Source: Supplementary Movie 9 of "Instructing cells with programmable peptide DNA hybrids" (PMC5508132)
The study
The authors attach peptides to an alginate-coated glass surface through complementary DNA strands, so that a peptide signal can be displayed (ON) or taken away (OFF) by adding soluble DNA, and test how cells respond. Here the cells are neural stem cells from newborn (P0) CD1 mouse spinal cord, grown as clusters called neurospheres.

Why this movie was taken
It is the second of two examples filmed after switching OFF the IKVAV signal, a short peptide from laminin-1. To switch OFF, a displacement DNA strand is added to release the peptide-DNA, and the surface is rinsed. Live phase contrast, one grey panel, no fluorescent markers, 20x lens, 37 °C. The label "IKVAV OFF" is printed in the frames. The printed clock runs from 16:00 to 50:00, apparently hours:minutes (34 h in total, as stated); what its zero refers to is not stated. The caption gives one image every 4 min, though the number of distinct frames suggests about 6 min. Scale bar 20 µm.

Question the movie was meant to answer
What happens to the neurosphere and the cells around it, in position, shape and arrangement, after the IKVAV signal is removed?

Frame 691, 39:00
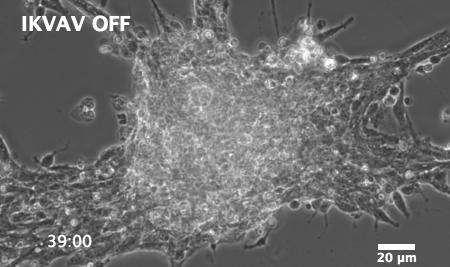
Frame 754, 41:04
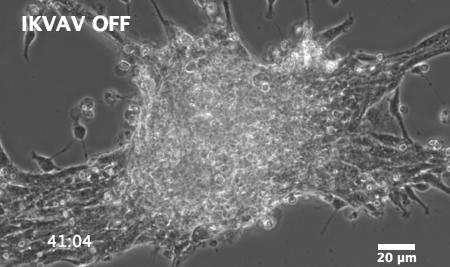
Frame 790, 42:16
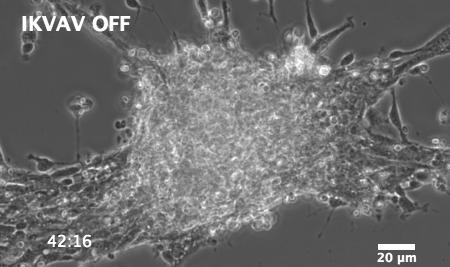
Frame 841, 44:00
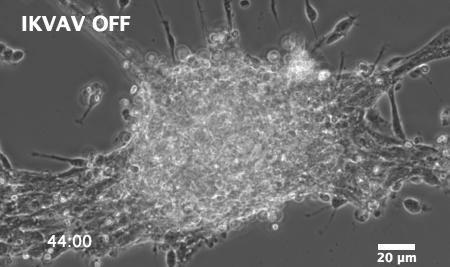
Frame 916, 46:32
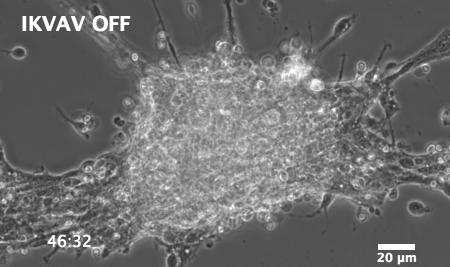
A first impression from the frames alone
A bright linear rim forms inside the core edge side by side and leaves rounded cells outside it. Seen: a bright line parallel to the margin appears facing the large gap around 39:00 to 41:12. One along the lower margin strengthens from about 44:00, and one along the upper margin is clear by 48:56. By 50:00 they frame a polygonal core, and many round bodies sit outside the upper and lower lines. Inference: this could be a supracellular contractile cable, a fold where the thick layer buckles, or a boundary where coherent cells sort from weakly adherent ones. A steep tissue edge also makes a phase halo, but a halo alone does not explain the round cells outside the line.

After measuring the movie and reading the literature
Bright rim marks thick core's exposed edge
After an adhesion signal is removed and the thin sheet of cells around a neural stem cell cluster pulls back, a bright, inward-bowed line becomes clear just inside one newly exposed edge, with rounded cells beside it; similar rims are seen at bare-facing edges in four of five other movies, also without switching off, and their cause is untested.

What causes the bright line cannot be tested here: there is no stain, depth section, force or cutting experiment. What can be checked is where and when it appears.

When the IKVAV peptide is removed, the thin sheet of cells around this neurosphere withdraws and its thick core comes to border bare surface. Of three edges named by the first reader, one holds up as a late line. At the lower edge it scores 36-40 grey levels above both flanks, against a maximum of 24-26 in 150 random tiles inside the core. It stays within about 2 px over the last four hours, lies about 12 µm inside the outline and bows inward, though its contrast varies with focus. Rounded cells sit outside it.

The edge facing the large gap has a line from the first frame, strongest early, then fading to borderline. The upper line is visible near the end but does not exceed control. Some rounded cells precede the continuous lower line, and others lie inside the core, so the line need not have sorted them.

At the lower edge the skirt narrows from about 50 to 10 px by frame 751, and the line becomes continuous afterwards. However, part of that band exceeded control from frame 201, perhaps because the search caught the skirt's own edge. Rims are seen in 4 of 5 other movies, but with rounded cells outside clearly only in Movie 8. Movie 7, with a full skirt, lacks one. In Movie 10 rim brightness follows switching only loosely, with overlapping values and a lag. Movie 12 shows rims under ON, and Movie 14 starts with a ring. The rim is therefore not specific to switching OFF, and exposure alone does not guarantee it.

The simplest reading, about 65% likely, is a steep or compacted free edge of a thick aggregate, with tension possible from its shape. A cable, a marker-rich shell or a fold are not excluded; sorting is least favoured. In keratinocytes, phase-bright edges beside non-adhesive gaps carry F-actin cables, the nearest known result opened.

The paper prints the last frame, line included, without comment (Fig 4d), reports regrouping and shows marker-rich outer rims in Fig 4h and Supplementary Fig 17d. Fig 4d labels what looks like frame 1 as IKVAV ON, 20 h, so the switching time is uncertain. What remains new is small: an undescribed but familiar-looking bright edge in neurospheres on this surface.

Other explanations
Supracellular actomyosin cable. For: smooth concave line between anchors; phase-bright gap edges carry F-actin in keratinocytes (PMC4309897). Against: no actin or myosin image of these clusters found; a steep wall looks alike. Needs F-actin/phospho-myosin sections and laser cuts: cannot be run. About 35%, compatible with the main reading.
Outer shell of retracted marker-positive cells. For: Nestin and Tuj-1 rims in IKVAV OFF (Supp Fig 17d), GFAP and Nestin rings after IKVAV removal (Fig 4h), text on cells retracting to the outer region. Against: different clusters, no registration with the phase line; similar Nestin rims also occur in some FGF-2 panels before IKVAV (Fig 4g). About 45%, compatible.
Fold or buckle. For: line lies inside the outline. Against: no overlapping layer resolved. Needs z-sections. About 15%.
Cell-sorting boundary. For: round cells outside the lower and upper lines. Against: some precede the continuous line, others are inside the core; lost adhesion or death explains rounding (survival lowest in IKVAV OFF, Fig 4f). Needs cell-type labels. About 10%.
Halo or focus alone. For: steep edges brighten; rho -0.45 with sharpness. Against: stable position, inside the outline. Needs a focus series. About 15%.

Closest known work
Nearest opened: PMC4309897 (passages read). Same: an edge with strong phase contrast beside a non-adhesive area, with F-actin cables. Differs: flat keratinocyte sheet closing a gap, actin stained; here a thick neural aggregate retracting, unstained.
PMC5508132 (source, passages read): same movie, regrouping and marker-rich rims reported; the line is printed but not described.
Abstract only: PMC10165398, partial loss of adhesion triggers actomyosin-dependent rounding of single cells; PMC11285874, aggregate spreading and surface tension; PMC10724447, DNA-switched RGD adhesion.
Left as new: only that such a bright edge is visible, undescribed, in neurospheres on this switchable surface.

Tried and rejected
Onset facing the gap at 39:00: rejected, a line is there from frame 1 and strongest at frames 101-401. A programmed side-by-side sequence: not supported, since the left line came first and only the lower is strong late. Exposure alone as sufficient: not supported (left fades, upper fails control). Line shifting with focus: position stable within about 2 px, contrast somewhat focus-dependent. First detector had only two control bands; replaced by 150 tiles. Clean ON/OFF switching of the rim in Movie 10: not supported, values overlap. Sorting as necessary: rejected. Searches found no direct neurosphere match.

